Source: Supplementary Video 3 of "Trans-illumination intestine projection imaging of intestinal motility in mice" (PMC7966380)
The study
The authors built a near-infrared trans-illumination system (TIP) to film the intestine non-invasively in awake, free-moving mice, and also imaged anaesthetised mice.

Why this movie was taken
It is one of three movies of free-moving mice at different times after gavage; this one is 2.5 h after. Six-month-old female ND4 Swiss Webster mice were fasted for 24 h, shaved on belly and back, and gavaged with 200 µL of BNc micelles, a non-nutritious dye that absorbs near-infrared light. An 808 nm beam, steered to follow the mouse, enters from the back; a camera below records the light coming through. Dye-filled intestine absorbs the light and looks dark; tissue without dye looks bright. Single greyscale panel. In the paper's processing, free-moving frames are rotated and shifted to hold the body in place, then cropped. Single-colour imaging was at 15 frames per second; whether all frames are kept here is not stated. No clock or scale bar is visible in the frames seen.

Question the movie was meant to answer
How, if at all, do the dye-filled parts of the intestine change in shape, width and darkness over time in an awake mouse at this stage?

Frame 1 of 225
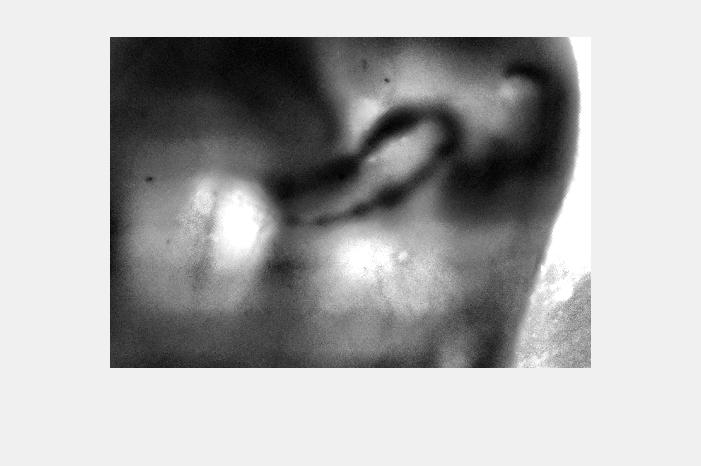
The mouse intestine is a muscular tube whose circular smooth muscle narrows the lumen and whose longitudinal muscle shortens it. Known work shows that interstitial cells of Cajal pace this muscle with slow waves, while enteric neurons decide which waves become contractions. Segmentation rings mix the contents in place; peristalsis squeezes behind a bolus and relaxes ahead of it, carrying it toward the anus. This mouse is awake, so anaesthesia is not damping that activity, and fasting probably leaves little food to mix with the dye. BNc micelles fill the lumen and absorb the near-infrared light, so a gut segment's darkness reports how much dye lies along the light path, and its width approximates the filled lumen.

At 2.5 h, dye outlines a hairpin loop in the abdomen. One limb is broad and well filled; the other tapers to a thin, beaded strand, suggesting little content and perhaps ring contractions between small pockets. A second dark, curved structure near the flank is probably overlapping dye-filled bowel, possibly including caecum, but one projection cannot identify it. The large diffuse dark region beside the loop could be thick tissue or uneven illumination. One frame cannot separate active contraction from passive emptiness; changes in width and darkness will.

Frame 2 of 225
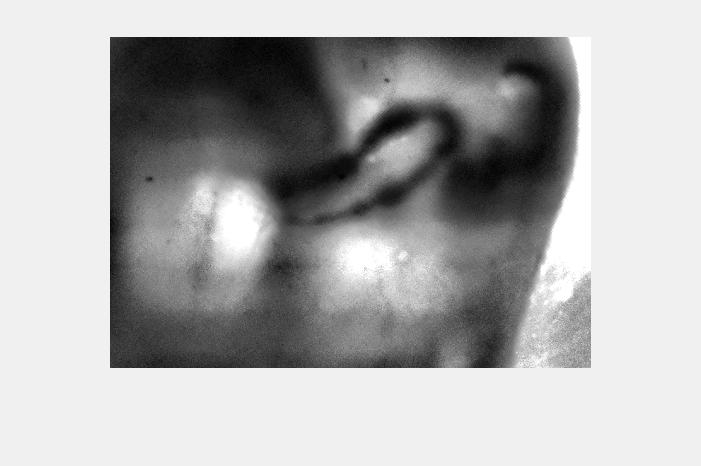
The intestine holds its shape over this single-frame step: the broad limb stays filled, the hairpin bend keeps its width, and the small dye pockets on the thin limb remain in the same order, with the largest still nearest the bend. The darker bowel near the flank also keeps its outline. Slight differences in edge sharpness and shading are no larger than the mouse's own movement, the shifting beam or frame alignment could produce, so they are not evidence of contraction.

Stillness here says little about motility. In other work, slow waves in mouse small intestine recur roughly every 1.5 to 2 s; if every frame was kept at 15 per second, this step is about 0.07 s, a few percent of one cycle. Muscle could be partway through contracting or relaxing without moving enough dye to show. The beaded limb therefore remains ambiguous between held ring contractions and scant content.

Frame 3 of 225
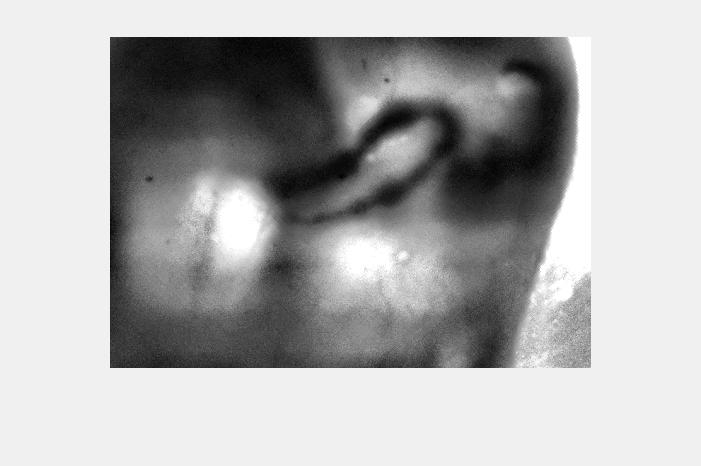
The circular muscle at the wide limb's narrow waist is probably beginning to relax. The dye column there is now about a third wider than in the first frame and blocks more light, as expected if dye is flowing back through an opening ring. The stretch next to it on the bend side, which was the fullest part of this limb, has become slightly thinner. Widening at one site while its neighbour narrows is how dye would be exchanged between adjacent segments. A tilt of the whole loop should not favour one site at the other's expense, although the change is small and only two frame steps old.

The hairpin crest was already somewhat pale at the start and is no paler now, so it gives no sign of a fresh squeeze. The thin limb keeps its pockets and their order. The loop has also been carried slightly as a whole, while marks probably on the belly skin stay put. Local exchange between neighbouring segments is suggested, but it is too brief to distinguish mixing from transport.

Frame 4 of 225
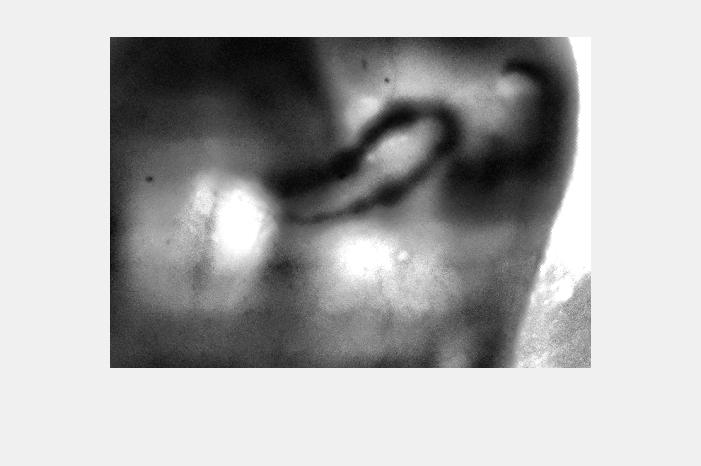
The waist of the wide limb keeps opening while its neighbour keeps narrowing. The dye column at the old waist is now about two thirds wider than in the first frame, and the stretch next to it toward the bend has lost about a fifth of its width, so the two are nearly equal. A ring relaxing at one site while circular muscle starts to squeeze the next is the likeliest reading. Because both changes have run in the same direction through several frames, random variation in sharpness is a poor explanation.

The speed is plausible for muscle: if every frame was kept, this is about 0.2 s of a slow-wave cycle lasting well over a second. Over the same frames the hairpin crest stays equally pale, and the thin limb keeps its largest pocket and its smaller beads, so the redistribution is local to the wide limb. Light also varies in the dye-poor tissue beside the loop, but that says nothing about gut muscle.

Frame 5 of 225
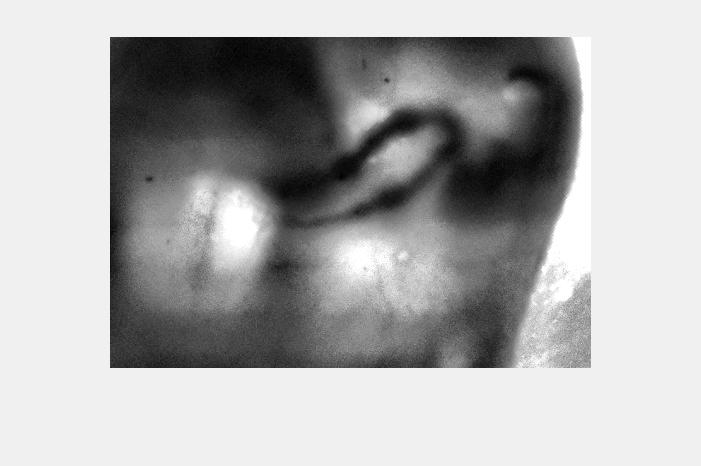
The intestine has been carried within the abdomen while its own slow squeeze continues. The hairpin crest and the upper tip of the flank bowel move together toward the thin limb's side, while small marks that are probably on the belly skin stay put. The thin limb moves less, so the loop closes slightly.

Neighbouring bowel moving in the same direction in one step argues for an outside push. A breath, with the diaphragm pressing on the viscera, or a change in posture or abdominal wall tension are likely causes. Awake mice breathe several times a second, fast enough to act in about 0.07 s if every frame was kept, whereas gut slow waves are much slower. A small body tilt could also shift deep bowel against skin through parallax.

The dye is being redistributed more gradually than this jump. The wide limb's old waist has filled until it transmits about half the light it did at the start, while the stretch next to it toward the bend has grown paler and now matches it in width. Displacement alone is not evidence of peristalsis, but this exchange, built up over several frames, probably reflects circular muscle.

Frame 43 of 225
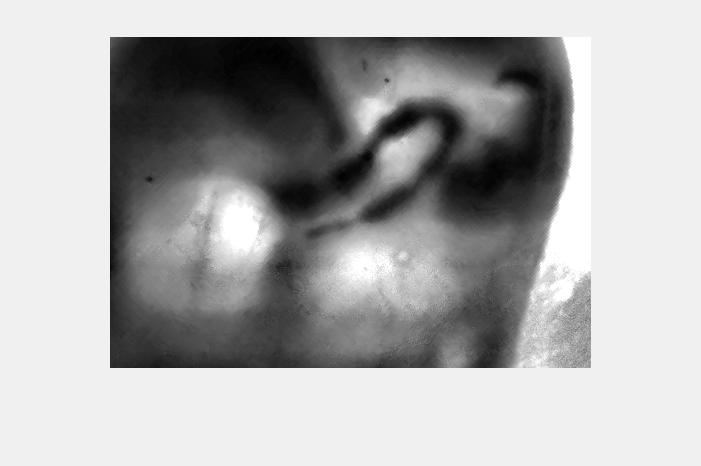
The intestine is segmenting rhythmically: circular muscle probably squeezes dye out at one narrow ring, relaxes, then squeezes at the next site. Early in this interval a tight neck all but split the broad limb, held for roughly half a second and refilled. A second neck then formed nearer the bend and refilled in turn. Now the first site is closing again, about 1.5 s after its earlier closure began if every frame was kept. That matches the slow-wave interval of mouse small intestine, near 37 to 40 per minute in other work (PMC7817771), so slow waves are probably pacing it.

The thin limb takes part. Its far strand gathered dye into a blunt bead that later faded, and a pale gap has just opened beside the largest pocket, making it plumper and better defined. Breathing carries the loop every few frames, and a slower posture change has shifted it toward the flank, but neither would open and close necks in turn along one limb. Closely spaced, alternating rings suit mixing. No pocket has clearly travelled, so net transport is not established.

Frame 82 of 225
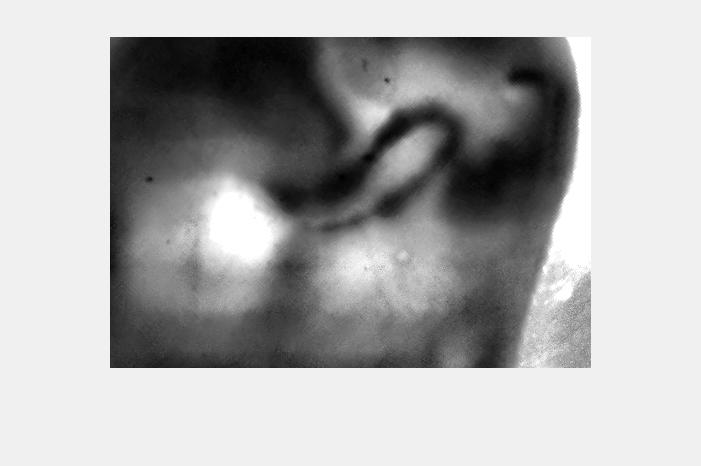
The circular muscle has passed through nearly two more rounds of squeezing, and the broad limb is now caught between them. Its earlier neck released and one formed nearer the bend. The first site then closed again, and the squeeze returned toward the crest, where the last neck is now refilling; hence the nearly continuous column. Each neck held for roughly 0.6 s if every frame was kept.

The thin limb kept the same time. A pale gap beside its large pocket closed as another opened farther out on the strand, and this exchange happened twice, almost in step with the necks on the broad limb. The gaps switched between sites and did not glide, so dye was probably divided and rejoined there. The lumen between bend and pocket also narrowed and reopened twice, leaving the pocket as a compact bulge near its old place.

This shared beat suggests that one slow-wave rhythm paces both limbs. Breathing is much faster, so the sway of flank bowel and body edge does not explain it. Local mixing remains likelier than transport.

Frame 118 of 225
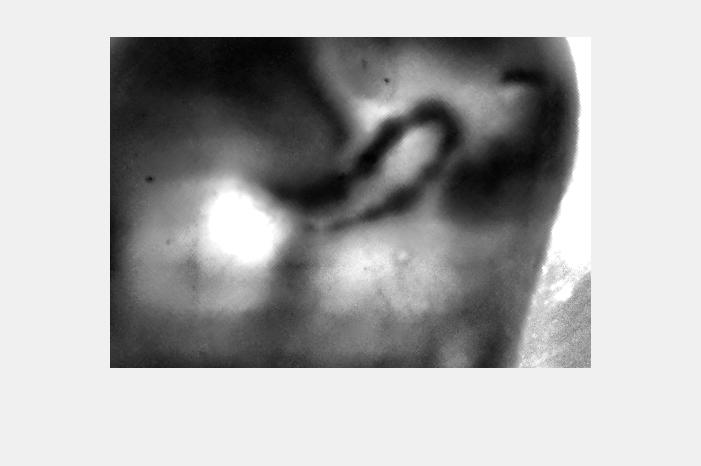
The circular muscle keeps alternating its squeeze, and the thin limb's large pocket has been released into a longer spindle. Midway through this interval the lumen closed between bend and pocket while a pale gap opened at the pocket's other end, boxing the dye in. The narrowing nearer the bend then eased, and the dye spread that way, shifting the pocket's darkest part toward the bend by about the width of the loop's fuller limb. That is the opposite direction from its last shift, as to-and-fro mixing would give.

The pale gap now isolating a small far bead is a new one. The gap beside the pocket held for about half a second and refilled as this one opened farther out, so it is probably a fresh ring and not simply an empty stretch.

The broad limb followed the same pattern, with successive necks giving way to today's indentation near the crest and a shallow dent farther out. The flank bowel and body edge sway together several times a second, as breathing would produce. About 2.4 s have passed if all frames were kept, and no bolus can be followed along the gut.

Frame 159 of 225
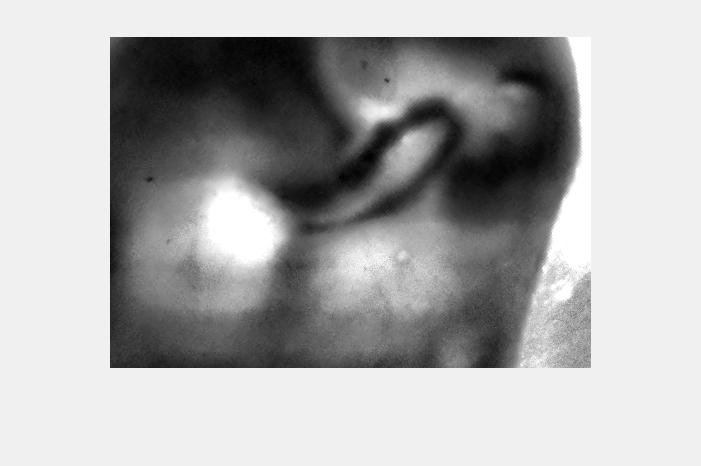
The thin limb's squeezing has faded, leaving its lumen open and smoothly filled. The gap that isolated the far bead refilled, one weak gap followed, and then the spindle merged into an even column tapering away from the bend. The depth of its rhythmic paling has fallen to about a quarter of what it was a few seconds ago. The muscle there probably still receives slow waves, but too few or too weak contractions follow to divide the dye.

The broad limb weakened less. Shallow necks have continued to appear in turn along it at about the earlier rhythm, and one is now sharpening near the crest. The two limbs are therefore no longer equally active, although they had been squeezing in step. In other work, waxing and waning of slow-wave-driven contractions accompanies intestinal segmentation (PMC3989585); local loss of excitatory nerve drive is another possibility.

In the flank bowel, darkness now lies in an uneven band with paler tissue below. Wall contraction could redistribute dye this way, but so could posture or overlap. The loop sways with breathing as before, so steadier breathing does not explain the quiet thin limb. No bolus can be followed.

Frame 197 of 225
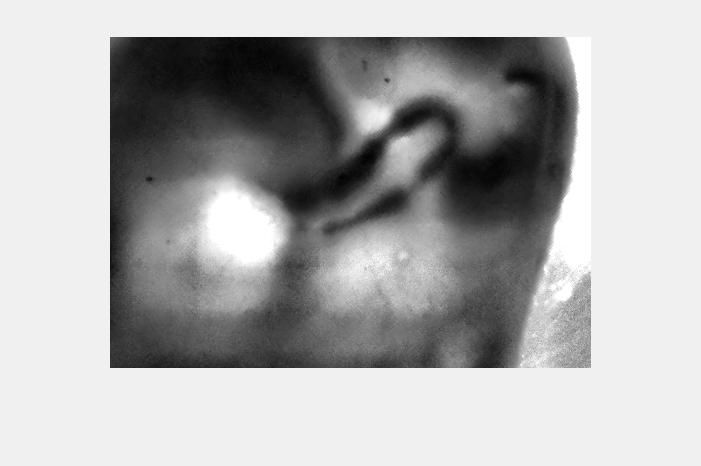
The thin limb's circular muscle has resumed strong contraction after its quiet spell. A brief gap opened first on its far strand and refilled. A tight neck then formed between the bend and the spindle and has deepened over about half a second, while the far strand paled to a gap again. Dye has therefore been gathered into the spindle from a smooth column, as repeated, reversible closure would give.

The broad limb's necks have strengthened too. They have taken turns along it, closing in mid-limb, then nearer the crest, then back in mid-limb, where a clear neck now stands with dye plump on both sides. This neck grew steadily over about 0.4 s if every frame was kept, a believable pace for smooth muscle, so tilt is not needed to explain it. Its previous closure at nearly the same site was about 1.5 s earlier, again close to one slow-wave cycle.

The flank bowel's dark area is more even and extends lower, but the body edge has changed shape too, so posture could explain it. No pocket can be followed travelling along the gut.

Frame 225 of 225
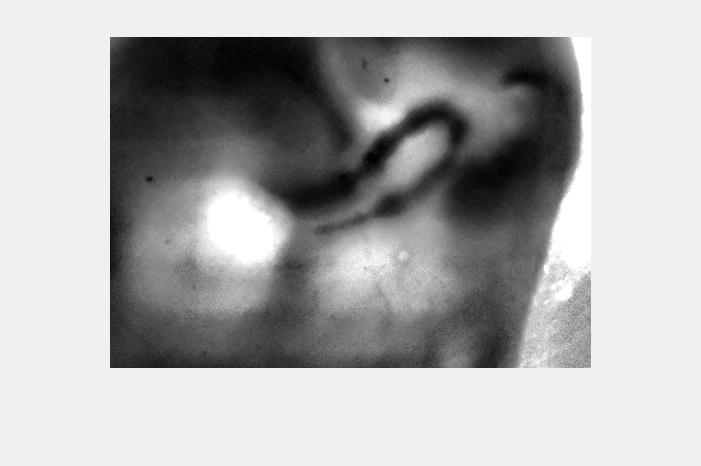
The circular muscle has moved its squeeze through another round in both limbs. On the thin limb, the tight neck opened and dye spread back through it; a second neck then closed closer to the spindle and is now easing, leaving a compact bulge still near its old place. This stretch keeps gathering dye and spreading it out.

On the broad limb, the mid-limb neck released and its neighbour toward the crest closed. The squeeze then returned to the middle of the limb. That latest neck is now softening, while a shallower one deepens farther out between two darker beads. The loop's shift toward the flank is probably posture, and the quick sway with the body edge is probably breathing; neither follows the necks' slower rhythm.

If every frame was kept, the movie spans 15 s, and necks have returned to the same stretch of the broad limb about every 1.5 s. Neighbouring sites take turns, which favours segmentation and mixing over sustained peristalsis. No bolus can be followed travelling, although slow net transport remains possible.

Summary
The intestine's circular muscle squeezes luminal dye out of narrow rings and lets it flow back on relaxing. Other work shows that slow waves from interstitial cells of Cajal pace this muscle and enteric neurons gate it. Times assume 15 frames per second with none dropped. Already in the first 0.3 s (frames 1–5), a waist on the broad limb refilled as the stretch beside it thinned. Necks then kept forming in turn along that limb, each lasting roughly 0.6 s and returning to the same stretch about every 1.5 s (near frames 23, 45, 70 and 94, for example). Up to about 8 s, gaps on the thin limb alternated between neighbouring sites, nearly in step with the broad limb for much of that time. Around 9–11 s (frames 140–165) the thin limb fell quiet and smooth while shallow necks continued on the broad limb; both strengthened again by 13 s (frame 197). Much faster sway, shared with the body edge, carried the whole loop. Rhythmic segmentation therefore probably occurred within a breathing abdomen, without visible bolus transport.

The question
Yes, the dye-filled gut changes shape, width and darkness. Necks on the broad limb narrow its dye column from full width almost to nothing and back (frames 17–28 and 40–51). On the thin limb, a gap beside the large pocket refills as another opens farther out (frames 42–60, 65–82 and 101–119). These changes remain after following the loop's motion and develop over about five frames, so they need not be tilt. The abrupt paling in the fixed-line kymograph near frames 42, 65, 170 and 193 is these necks forming where the line crosses the broad limb. The large thin-limb pocket shifts back and forth by about the width of the broad limb's column without leaving. Segmentation is the likeliest reading; slow net transport cannot be excluded. Flank-bowel changes remain ambiguous.

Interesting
1. Necks recur about every 22–24 frames, or 37–41 per minute, close to contractions at 36.7 per minute in isolated mouse intestine and about 40 in unanaesthetised mice (PMC7817771). The body edge instead moves at about 3.4 per second, as breathing would, with almost no power at the neck rhythm. I am confident in the rhythm and fairly confident of slow-wave pacing. The authors' anaesthetised movie has a similar brightness rhythm per frame. Simultaneous electrical recording would test the link.

2. After a neck releases on the broad limb, the next usually opens one step nearer the bend about 9 frames later, but takes about 14 to return. Over most of the loop this timing bias runs from the broad limb toward the thin end, perhaps because slow waves travel that way. That would make the thin end aboral. I am moderately confident in the bias, less in its cause; one stretch of the thin limb did not show it. Following the dye for minutes would show where it goes.

3. The thin limb's rhythmic paling drops to about a quarter of its earlier depth around frames 140–170, then recovers, while the broad limb weakens by only about 40%. Waxing and waning of slow waves is linked to segmentation in other work (PMC3989585), but changing neural drive would look similar. I am confident in the quiet spell, unsure of its cause. Longer filming with and without nerve block would separate these.

